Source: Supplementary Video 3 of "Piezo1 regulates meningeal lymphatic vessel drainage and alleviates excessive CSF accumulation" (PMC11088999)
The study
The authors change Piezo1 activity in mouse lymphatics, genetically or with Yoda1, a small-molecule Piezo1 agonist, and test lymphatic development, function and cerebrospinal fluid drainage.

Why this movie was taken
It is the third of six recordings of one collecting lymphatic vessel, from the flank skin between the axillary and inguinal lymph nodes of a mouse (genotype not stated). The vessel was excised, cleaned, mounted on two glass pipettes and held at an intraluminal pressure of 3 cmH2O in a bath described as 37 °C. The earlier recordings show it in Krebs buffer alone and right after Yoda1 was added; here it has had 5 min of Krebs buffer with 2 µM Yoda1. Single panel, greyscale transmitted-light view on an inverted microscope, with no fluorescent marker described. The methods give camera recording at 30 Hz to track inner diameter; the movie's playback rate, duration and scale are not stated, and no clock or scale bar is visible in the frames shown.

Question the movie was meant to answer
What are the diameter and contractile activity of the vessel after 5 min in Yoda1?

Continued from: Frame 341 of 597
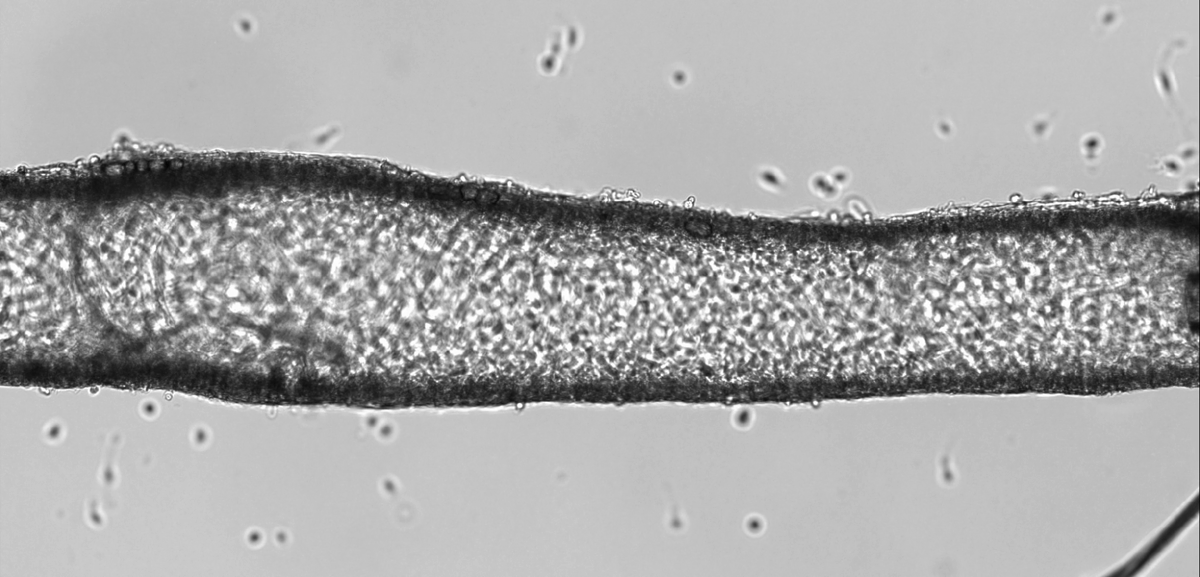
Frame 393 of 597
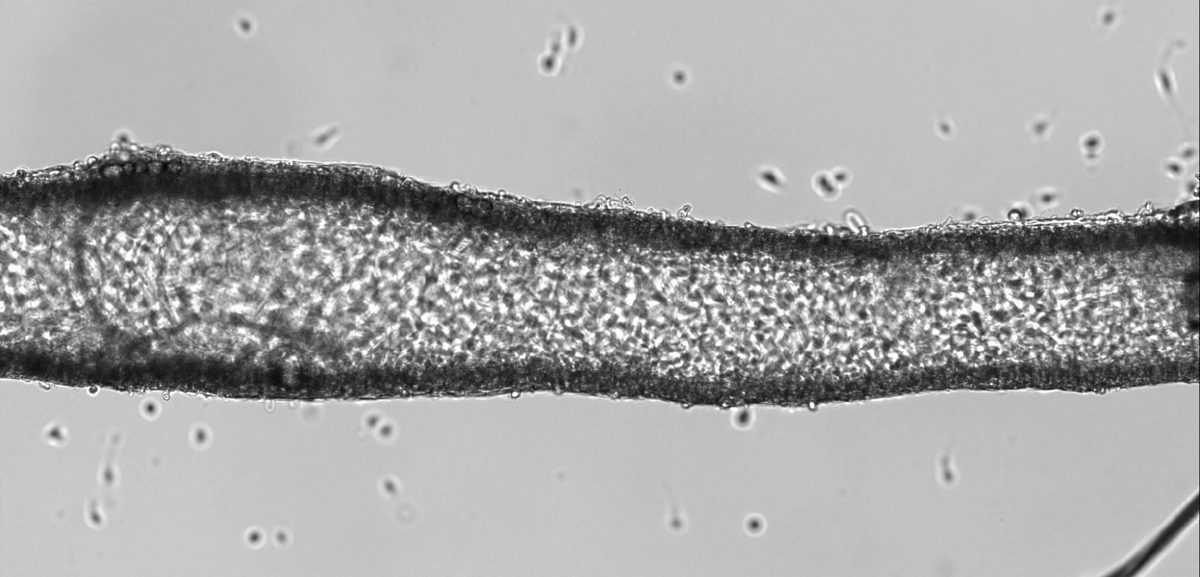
The lymphatic muscle rests through another long diastole and then fires a segment-wide beat, so the pacemaker is holding a slow rhythm for a third cycle. The vessel stays at its filled diameter in every view from 341 to 384. It begins to narrow near frame 386, and by frame 393 both walls are drawn inward and thickened, from the far end to the wall beside the sinus. The wall nearest the valve leads the far end by about a frame, the reverse of most earlier beats, so excitation probably now starts nearer the valve.

The interval from the previous onset is about 65 frames, close to the two of about 73 before it. The slow cycles contrast with the short run of 22 to 27 frames around frames 126 to 175. A slower drive to threshold, perhaps from nitric oxide–linked hyperpolarisation, would fit. If the far-end pacemaker slows, a site near the valve could fire first and take over, but that is a guess, and spontaneous drift remains possible.

The flat resting diameter shows no developing tone or dilation, and the beat is not weaker. The leaflet line moves with its wall, without clear opening or closing.

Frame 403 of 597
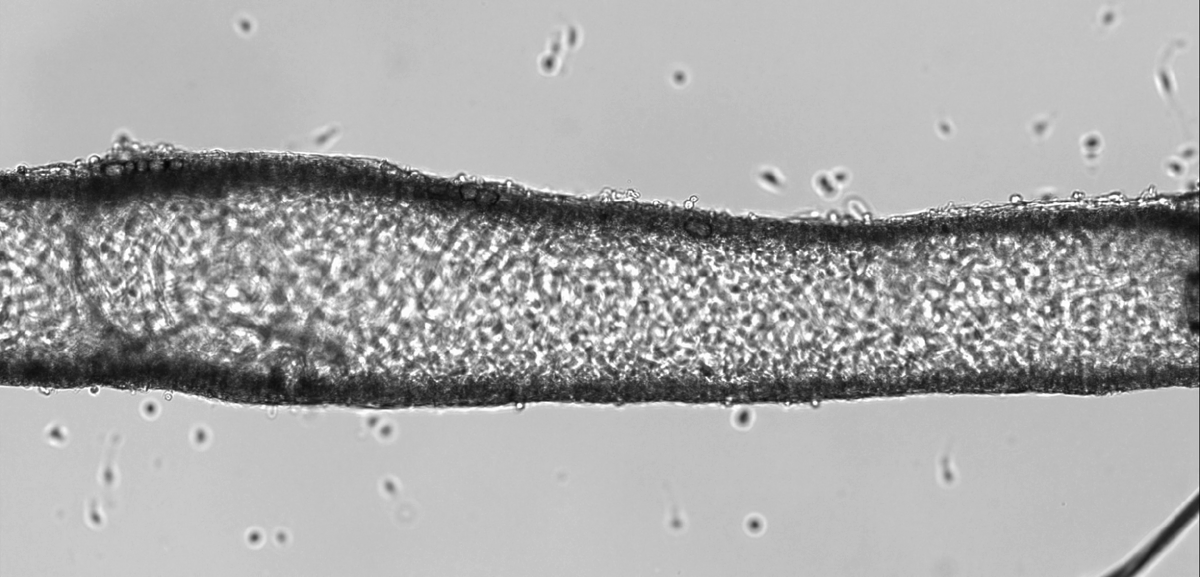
The lymphatic muscle relaxes and the pipette pressure refills the vessel, so even at the slower rhythm each beat still ends promptly. The segment is narrowed at frame 393. By frame 395 the upper wall has begun to move outward while the lower wall beside the sinus is still drawn in. Both walls spread through frame 396, recovery is nearly complete by frame 398, and diameter holds from about frame 400 to 403. The wall bands thin and the wavy lower wall straightens as muscle tension falls.

The two walls leave slightly out of step, probably because of uneven mechanical loading. Along the vessel, the wall near the sinus regains half its diameter up to about a frame before the far end, the reverse of the second beat's release but the same order in which this beat began.

With onset near frame 386, the contraction again lasted little more than 10 frames. Its unchanged brevity probably reflects normal calcium clearance and myosin deactivation, leaving diastolic pacemaking as the variable step. There is no residual tone after the beat, and the valve leaflet line shows no clear opening or closing.

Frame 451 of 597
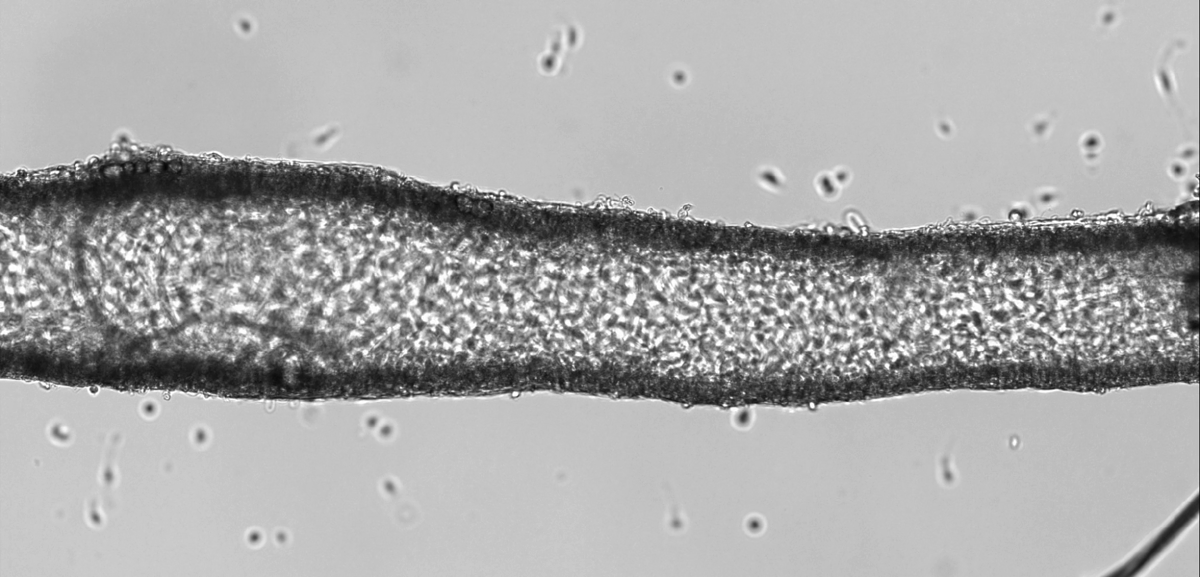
The lymphatic muscle rests through another full diastole and then fires a segment-wide beat, so Yoda1 still leaves rhythmic pumping intact. The vessel stays at its filled diameter from frame 403 to 443, with no gradual narrowing before the beat. By frame 451 both walls are drawn inward and thickened, including the wall beside the sinus, and the lower wall is wavy again. The wall nearest the valve starts about a frame before the far end, as in the beat before, so the leading site has probably stayed nearer the valve.

This beat begins near frame 444, about 58 frames after the last. Intervals have therefore shortened from about 73 to 65 to 58 while the vessel has kept the same resting diameter.

The pacemaker's drive to threshold is recovering slightly rather than steadily weakening. That argues against progressively deepening nitric oxide–linked inhibition, without excluding a constant effect on which spontaneous variability rides. The narrowing, about 15%, is as large as in the first beats, and valve opening or closing is still not clear.

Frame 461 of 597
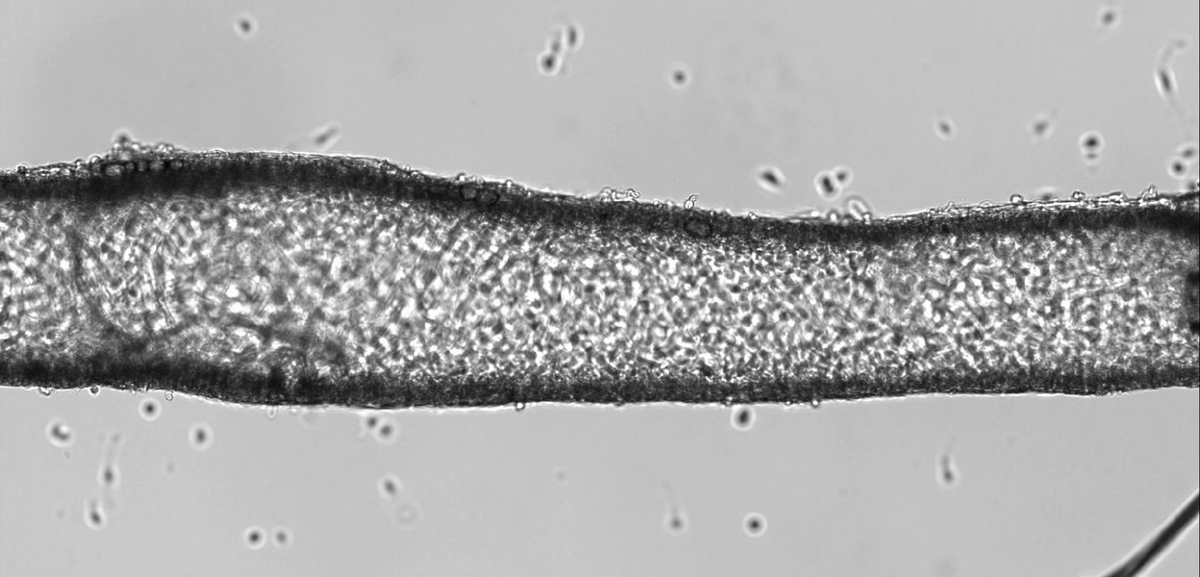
The lymphatic muscle releases this beat and the pipette pressure refills the segment, again without a sustained constriction. The walls are already moving apart by frame 453, while the lower wall is still wavy. Most of the diameter is back by frame 454, the lower wall has nearly straightened by 456, and little changes from 458 to 461. Near the sinus the upper and lower walls move outward together, and they regain half their travel up to about a frame before the far end. Relaxation thus again follows the order of contraction, though the lead is small.

The fast-then-slow reopening fits muscle tension falling quickly, probably as calcium is cleared and cross-bridges detach, with the elastic wall then settling at the diameter set by pressure.

Because refilling is nearly complete within a few frames, the long diastoles seen here add little visible filling. If stroke size stays similar, output at this fixed pressure would depend mainly on beat rate, so any slowing would cost pumping. The leaflet line shows no clear opening or closing.

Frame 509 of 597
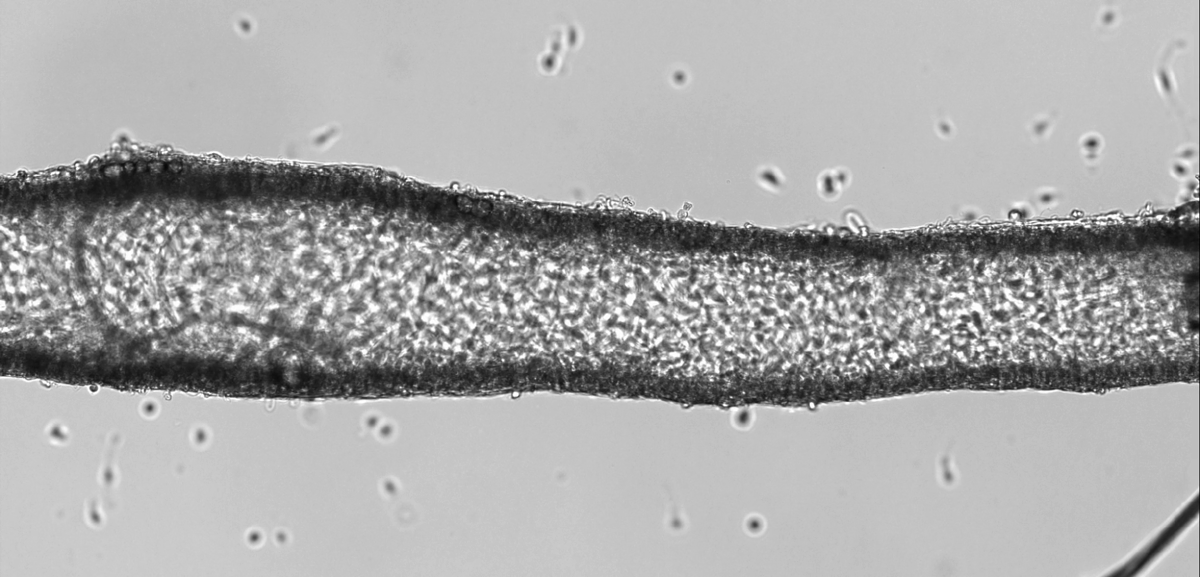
The lymphatic muscle stays quiet through another full diastole and then fires a segment-wide beat, so pumping in Yoda1 is still intact late in the recording. The resting diameter does not visibly change from frame 461 to 501. By frame 509 the upper wall is drawn inward along most of the segment, the lower wall beside the sinus has followed, and both wall bands are thicker. One lower-wall stretch again bows slightly outward, probably because uneven tension bends the vessel. The wall nearest the valve begins about a frame before the far end, for the third beat running.

Onset is near frame 503, so this interval is about 59 frames, almost the same as the 58 before it. The slow phase has thus levelled off, faster than the 73-frame intervals but well short of the 22 to 27 frames of the early run. This argues against progressively deepening inhibition, though a steady Yoda1 effect on rate remains possible.

The narrowing, about 15%, is as large as any so far, so the muscle's contractile reserve has not faded. The leaflet line shows no clear opening or closing.

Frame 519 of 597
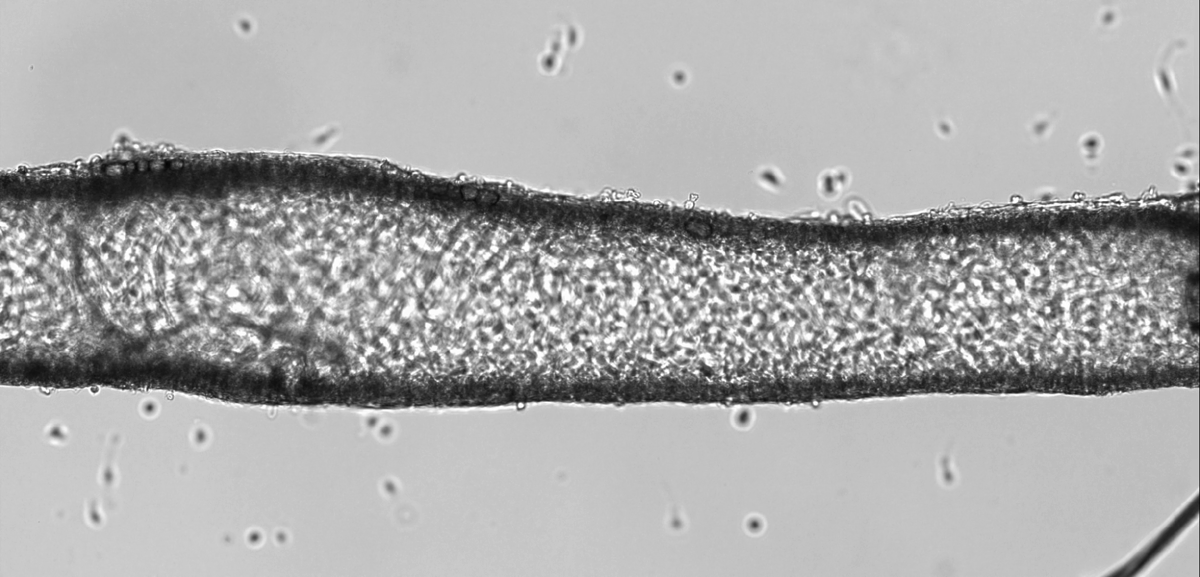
The lymphatic muscle lets go of this beat and the pipette pressure refills the segment, so contraction late in the recording is still brief and fully reversible. By frame 511 the upper wall has eased outward slightly while the lower wall is still wavy. Both walls spread quickly through frame 514, recovery is nearly complete by 516, and diameter holds to 519. The wall near the sinus regains half its travel up to about a frame before the far end, matching the order in which this beat began; the small upper-wall lead could come from uneven loading.

The inner diameter had narrowed by about 15%. Because volume scales with diameter squared, that would eject a little over a quarter of the segment's contents, much as in the first two beats.

The surface mottling returns to oblique streaks as the tube refills. This would fit stretched wall cells, although a focus change could contribute. The valve shows no clear opening or closing.

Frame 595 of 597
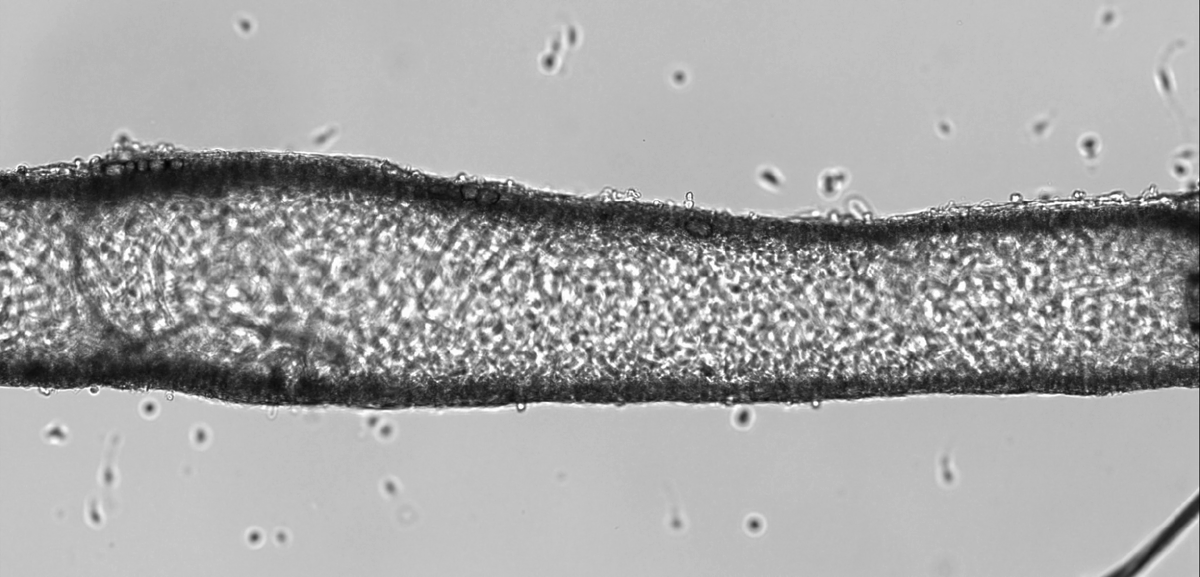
The lymphatic muscle fires two more beats, the second soon after the first, and the vessel ends the recording relaxed. It stays at its filled diameter from frame 519 to 544, begins to narrow near frame 548, is smallest at about 554 and is open by 570. It narrows again from about frame 575, is smallest near 581 to 582, and is open at 595. The intervals are thus about 45 and then 27 frames, as short as before frame 175, after a long slower stretch.

Both beats start at the end farthest from the valve, whereas the three before them led near the valve. The far-end pacemaker has probably resumed command, and every short interval in this recording ends with a beat from that end.

The last beat narrows the lumen slightly less, about 13% against 14%, so recovery after a short diastole may be a little incomplete. After 5 min of Yoda1 the segment pumps irregularly, with brief beats and an unchanged resting diameter. In Krebs buffer alone this vessel beat every 11 to 15 frames, narrowed by about 20% and had a smaller lumen between beats, so it is now slower, weaker and more relaxed.

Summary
This collecting lymphatic pumps by brief, coordinated contractions of its muscle layer. From other work, pacemaking triggers action potentials and calcium entry, and gap junctions spread excitation. Here the imposed pressure refills the tube between beats.

Thirteen beats occurred, beginning near frames 11, 57, 102, 126, 148, 175, 248, 321, 386, 444, 503, 548 and 575. The first peaked near 17 and had reversed by 22–24. Each beat lasted little more than 10 frames, with the walls moving inward and thickening. The vessel was open again at frame 595, at nearly the same diameter as at frames 1 and 73.

Rhythm varied more than beat shape. Intervals were about 46 and 45 frames, then a run of 22–27, two of 73, a drift back to 65, 58 and 59, and finally 45 and 27. Beats narrowed the inner diameter by 13–15%, slightly less after the shortest intervals. Probably the pacemaker's approach to threshold fluctuated while contraction and relaxation stayed similar.

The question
Largely answered, for one vessel. After 5 min in Yoda1 it is patent and rhythmically active. Its filled diameter is stable (frames 1, 73, 595), and beats narrow the lumen by about 14%, expelling roughly a quarter of its contents. The drug has caused neither lasting arrest nor sustained constriction.

Compared with its own Krebs recording, the vessel is slower, weaker and more relaxed: 13 beats against 45 in nearly the same number of frames, 14% narrowing against 20%, and a filled lumen about a quarter wider by the inner wall edges. The outer diameter grew only about 3%, so part of the inner change may come from how thick the walls look. That recording is described as about 2 min long; if this one runs at the same speed, the rate fell from about 22 to 6–7 beats per minute. Absolute diameter cannot be given without a scale.

Diameter alone cannot separate endothelial from muscle Piezo1. But with the nitric oxide synthase blocker L-NAME present, the same vessel in Yoda1 for 5 min beat 47 times and narrowed by about 23%, so the slowing probably needs nitric oxide. In other work mouse lymphatic endothelium expresses Piezo1 strongly and lymphatic muscle very weakly (PMC12632312). There is no vehicle time control, and the drug order was fixed.

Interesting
First, the leading end switched. Eight beats began at the end farthest from the valve, and five (near 102, 321, 386, 444 and 503) began nearer the valve, or at least not later there. In Krebs all beats began at the far end. Yoda1 may slow the dominant pacemaker enough for another to take over. In rat mesenteric lymphatics, contractions usually start near one end of the mounted segment, and their direction can switch (PMC12148206). Leads are only about a frame, so this is moderately sure. Faster recording or muscle calcium imaging would test it.

Second, diastole varied while contraction length barely changed. Krebs intervals were 11–15 frames, so this irregularity is not the vessel's normal state. It points to pacemaking as the affected step. Repeats with vehicle, randomised L-NAME and cell-specific Piezo1 deletion would separate nitric oxide from direct muscle effects.

Third, one lower-wall stretch bowed slightly outward while neighbouring wall was drawn in (frames 63, 327, 451). Muscle coverage may be patchy there, or tension may simply bend the mounted vessel. A similar wave in the lower wall is seen in Krebs, so it is a property of this vessel rather than of Yoda1. Staining smooth-muscle actin in the same vessel, with local calcium imaging, would distinguish them.

